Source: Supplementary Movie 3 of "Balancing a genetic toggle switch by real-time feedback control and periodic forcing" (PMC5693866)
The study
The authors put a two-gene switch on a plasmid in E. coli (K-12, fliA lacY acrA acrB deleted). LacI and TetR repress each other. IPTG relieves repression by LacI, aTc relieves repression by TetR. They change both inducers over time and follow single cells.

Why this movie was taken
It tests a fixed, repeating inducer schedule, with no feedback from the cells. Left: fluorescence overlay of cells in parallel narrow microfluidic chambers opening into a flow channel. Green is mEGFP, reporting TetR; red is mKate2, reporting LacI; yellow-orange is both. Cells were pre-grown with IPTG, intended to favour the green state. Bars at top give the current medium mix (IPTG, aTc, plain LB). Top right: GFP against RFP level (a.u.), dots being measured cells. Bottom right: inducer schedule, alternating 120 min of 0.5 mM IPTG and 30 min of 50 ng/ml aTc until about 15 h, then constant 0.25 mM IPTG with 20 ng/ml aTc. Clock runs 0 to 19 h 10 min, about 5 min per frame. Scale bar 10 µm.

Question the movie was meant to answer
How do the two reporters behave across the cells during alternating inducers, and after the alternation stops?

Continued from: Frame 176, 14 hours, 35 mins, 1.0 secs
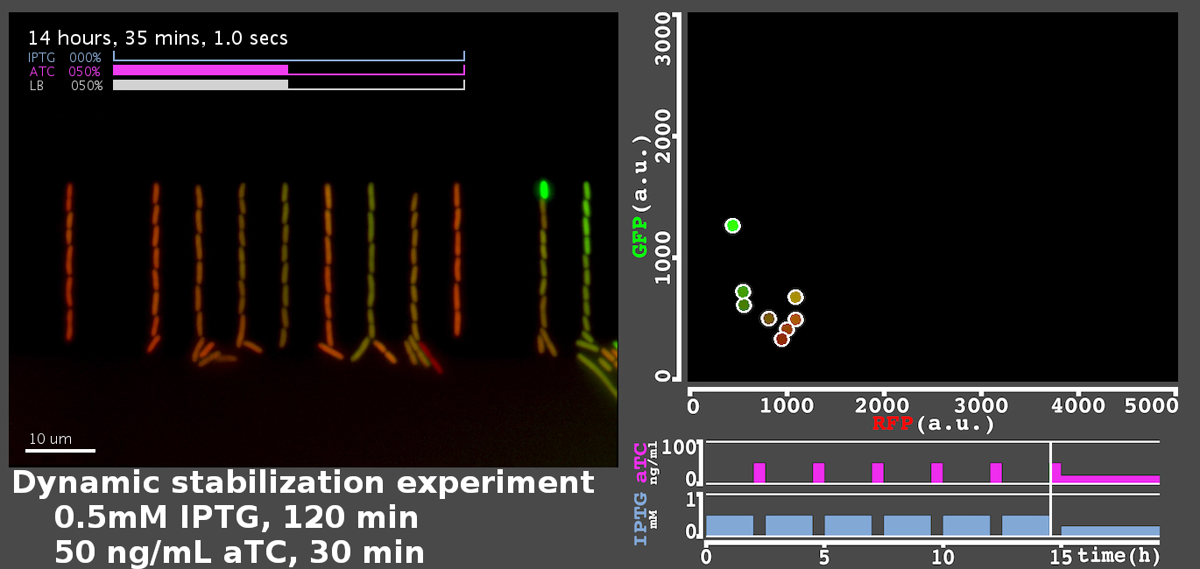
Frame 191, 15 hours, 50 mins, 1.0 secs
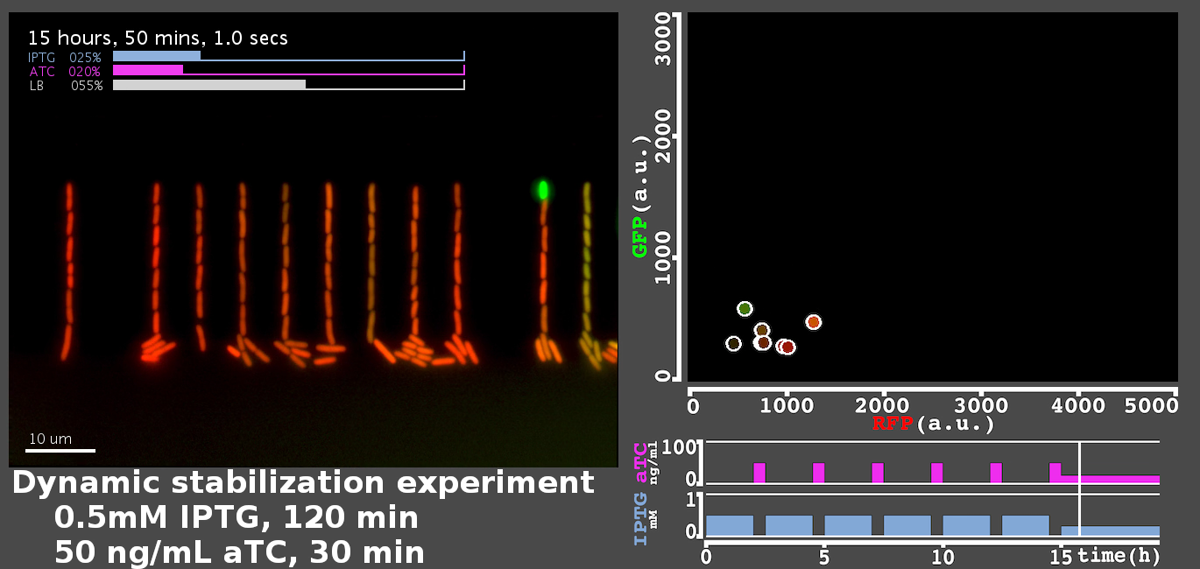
The sixth aTc pulse again tips the cells toward LacI after a delay, and the schedule has now changed to constant 0.25 mM IPTG with 20 ng/ml aTc, shortly after 15 h. During the pulse mKate2 still falls, reaching about 310-720 by 15 h 10 min, so the files look more TetR-rich although mEGFP barely rises. mKate2 then climbs to about 450-1,280 and is still rising, while mEGFP sinks to about 270-590.

The TetR leader loses its large lead: its mEGFP roughly halves in 45 min, a pace near dilution, so *tetR* synthesis has probably nearly stopped. It remains highest in mEGFP, but its earlier separation was not commitment; the shared pulse pulled it back toward the others.

These values resemble those at the same phase last cycle, so they cannot yet separate the pulse's after-effect from the constant mix. The test is whether LacI now keeps accumulating, since aTc remains and IPTG is halved.

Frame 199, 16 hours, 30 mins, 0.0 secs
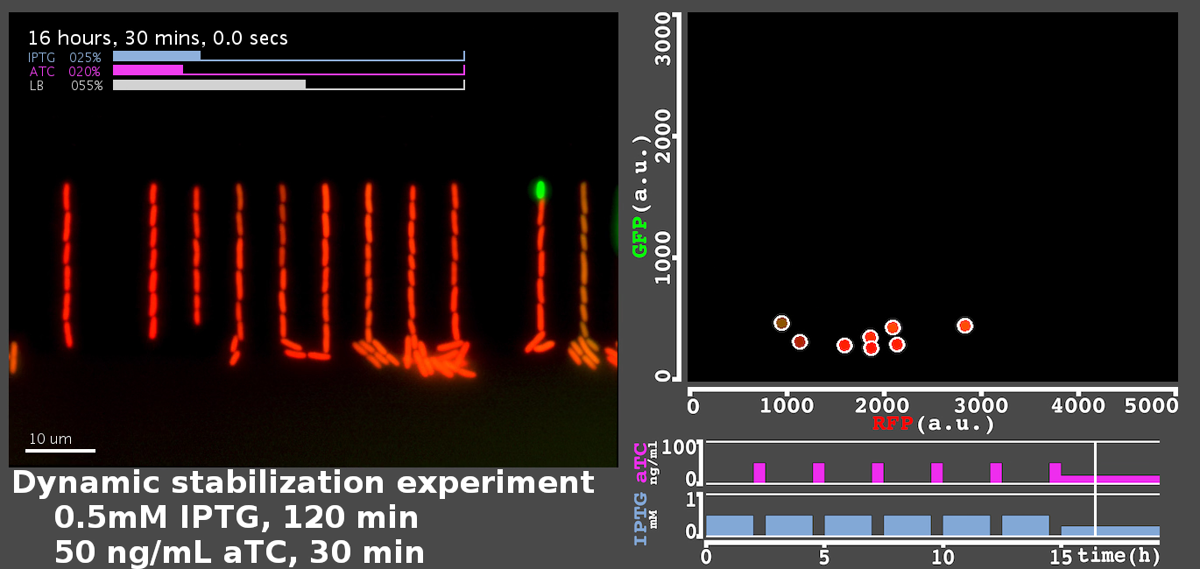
The constant mix answers the last note's test: LacI keeps accumulating, beyond any peak under alternation. All measured cells gain mKate2, from about 450–1,280 to 950–2,830, against earlier peaks near 1,570–1,680. Earlier rises had ended or slowed about 80 min after aTc left. This one accelerates 90 min after the pulse, with the highest cell gaining about 80 units in the first 5 min and nearly 300 in the last. Sustained aTc probably keeps TetR partly disabled, while halved IPTG leaves more LacI free to repress *tetR*, so synthesis far outpaces dilution.

The former TetR leader lags: its mKate2 rises only to 950 as mEGFP slips from about 590 to 460, whereas a cell that began with less LacI overtakes it. Its remaining TetR probably still restrains *lacI*. The end file also stays visibly mixed.

Most other cells hold mEGFP near 260–440 despite growth, implying residual *tetR* expression or a background floor. The population is moving together toward LacI dominance, though not yet shown to be locked there.

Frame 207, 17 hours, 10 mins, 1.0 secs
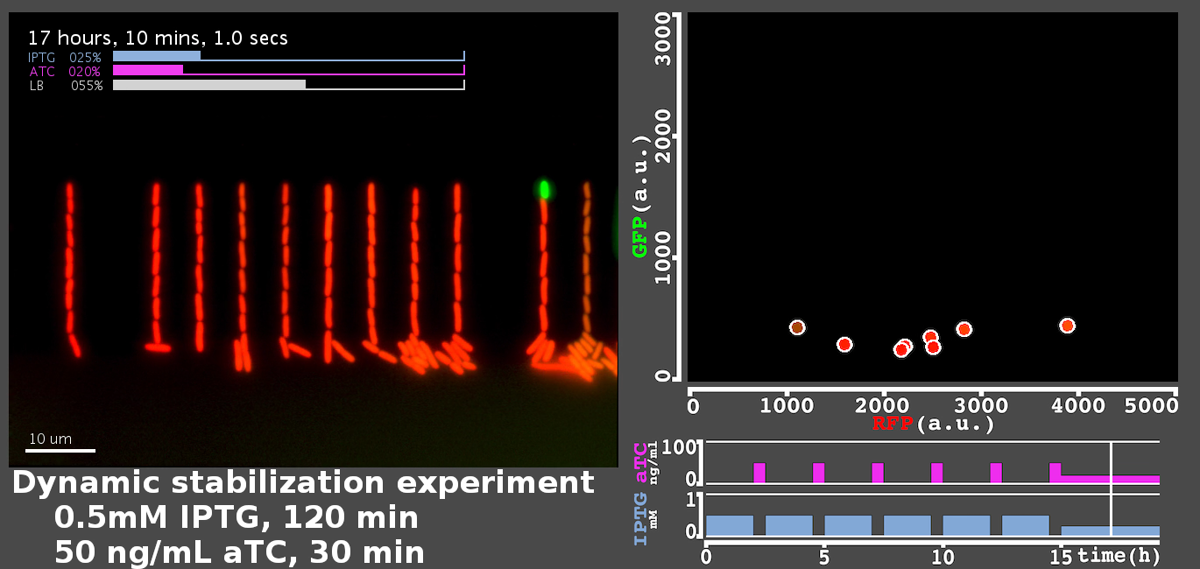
The cells move into the LacI-dominant regime, and then the surge slows sharply: LacI gain now roughly matches its dilution. All measured cells gain mKate2 until about 16 h 50 min, the highest reaching 3,800 from 2,830, then most hold near 1,100–3,900 for 20 min. The acceleration in the last note was therefore brief. Because files keep spilling cells from their mouths, a steady level requires continued *lacI* expression, unlike the falls that followed each peak under alternation.

Cells with very different LacI levels slow almost together. That hints at a shared cause, perhaps the fading after-effect of the last strong aTc pulse, and not only each cell reaching its own balance. Faster dilution is unlikely, since the files still double about every 36 min, as before. Several files still brighten a little in mKate2, so the plateau is not complete.

mEGFP stays near 250–450, so little of the remaining signal is lost. The former TetR leader gains least (950 to 1,110 mKate2), and the end file remains mixed, probably because residual TetR still restrains *lacI*. It is delayed or held between states; this interval cannot say which.

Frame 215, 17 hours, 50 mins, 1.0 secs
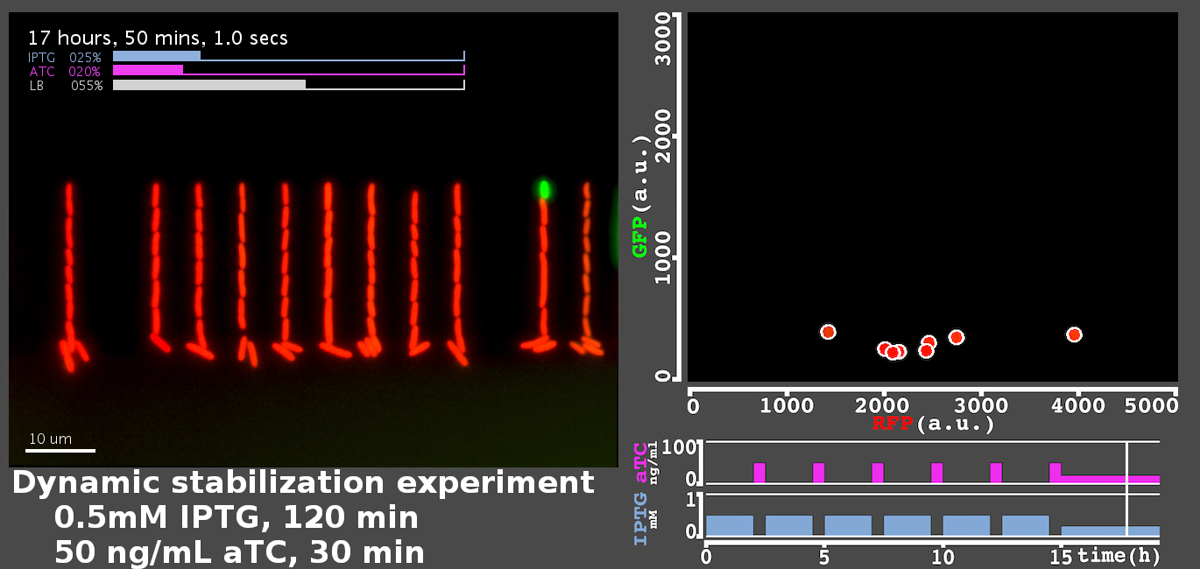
The lagging cells are now joining the LacI-dominant regime, so the former TetR leader, in the end file, looks delayed rather than held between states. Its mKate2 sits near 1,060 until about 17 h 25 min, then rises with increasing speed to about 1,430, while its mEGFP slips from about 430 to 390. The end file visibly shifts toward LacI. Its last TetR is probably thinning enough, with aTc disabling part of it, for *lacI* to escape repression and then hold *tetR* down.

Cells already rich in LacI broadly hold their balance between synthesis and dilution. Their plotted values mostly dip by about a tenth and then recover, the highest going from about 3,890 to 3,700 and back to 3,950, but their files show no matching loss of mKate2 and growth does not change. The shared wobble is therefore probably in the measurement.

mEGFP falls slightly everywhere, to about 220–390, but far less than dilution alone would give, leaving leaky *tetR* expression or a background floor. The population is converging on one state, with LacI levels still nearly threefold apart.

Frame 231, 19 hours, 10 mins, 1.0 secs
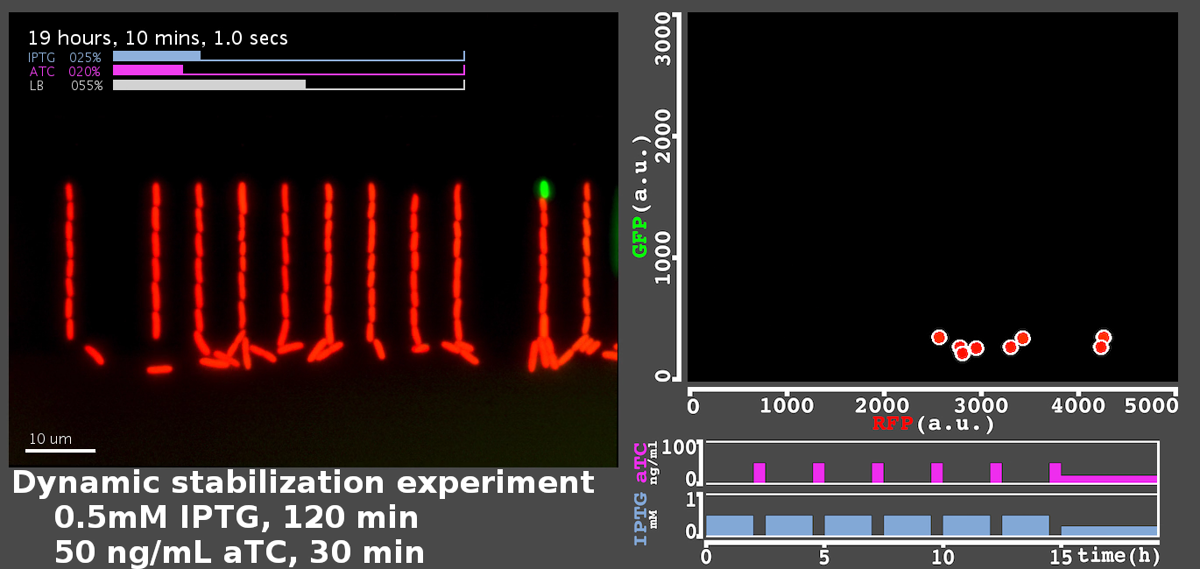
The population now converges on the LacI-dominant state. The former TetR leader climbs from about 1,420 to 2,570 mKate2, fastest in the first 25 min, and the visible cells of the end file become LacI-rich like their neighbours. The spread in LacI among measured cells narrows from nearly threefold to about 1.7-fold.

The plateau noted earlier was temporary: most LacI-rich cells gain too, one rising steadily from about 2,440 to 4,240. Only the highest cell wavers, reaching about 4,220, dipping to 3,710 and returning to 4,260. Files still spill cells, so these gains need strong *lacI* synthesis. mEGFP stays near 220–410. The swollen, undivided cell keeps its mEGFP and gains almost no mKate2, so it is probably neither diluting nor expressing.

Alternation kept cells mixed for hours; under the constant mix all measured cells here choose LacI. The mix does not dictate that outcome by itself: in a companion recording with 180-min IPTG phases, the same mix leaves three of nine measured cells TetR-rich (mEGFP about 1,200–2,200) and six LacI-rich. It therefore seems to allow both states, and these cells probably fell to LacI because they entered it with little TetR. With aTc still present, self-sustained locking remains untested.

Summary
LacI and TetR repress each other in growing *E. coli*, so inducers tip the balance while dilution erases old protein and daughters inherit the state. Growth stays steady throughout, doubling about every 35–40 min. At 0 h most cells are TetR-dominant, and one mixed lineage is losing LacI at about the dilution rate. The first aTc pulse (2 h) roughly halves mEGFP, but IPTG restores TetR by 3 h 45 min. Later pulses start from less fully restored TetR, so by 6–8.5 h the measured cells are mixed. LacI then rises and falls with each cycle, peaking near 1,600 mKate2 about 60–80 min after aTc leaves (11 h 10 min, 13 h 50 min), while mEGFP mostly stays low to intermediate. A TetR-recovering cell pulls ahead by 14 h 35 min, but the next pulse draws it back. After constant inducers begin around 15 h, LacI climbs past every earlier peak by 16 h 30 min. The lagging former leader follows, and by 19 h 10 min all measured cells are LacI-dominant (about 2,570–4,260 mKate2).

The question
Largely answered. During alternation the reporters shift together across cells, usually in opposite directions, and drift from TetR-dominant (0 h, 3 h 45 min) to a mixed, oscillating condition (12 h, 15 h 50 min). No measured cell stays committed to either state from about 8 to 15 h, without feedback from the cells. After alternation stops, mKate2 rises several-fold and mEGFP stays low (19 h 10 min): here the cells converge on LacI instead of splitting. The constant mix has less IPTG and more aTc than the schedule's average, but a companion recording with 180-min IPTG phases ends in the same mix with three measured cells TetR-rich and six LacI-rich. The mix thus seems to permit both states, and the shared LacI outcome here probably reflects how little TetR the cells had when alternation ended. Few cells are measured, and self-sustained locking is untested.

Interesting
1. LacI reporter keeps rising for about an hour after aTc leaves. The delay is clear; its cause is not. Retained aTc in cells lacking AcrAB, slow recovery of TetR, or mKate2 maturation could explain it; in budding yeast mKate2 matures with a half-time near 129 min, though under 20 min has been reported in vitro (PMC8938947). Compare *acrAB*+ cells, swap the reporters, and measure *lacI* mRNA after a pulse.

2. One swollen, undivided cell stays mEGFP-bright from the first frame to the end while its file becomes LacI-rich. It never gains mKate2 after any pulse, so it is probably dead or not expressing, and its glow shows that the TetR reporter is stable when growth does not dilute it. A viability dye and growth-arrested controls would help.

3. LacI peaks grow over the first four cycles, then level off, as if the cells remember earlier pulses. The trend is clear and is not explained by slowing growth. Incomplete TetR recovery is the likeliest cause: with 180-min IPTG phases in the companion recording, measured cells are back to low mKate2 (below about 160) before the last pulse. Retained aTc or changed plasmid copy number could add. Vary the IPTG interval and track copy number.

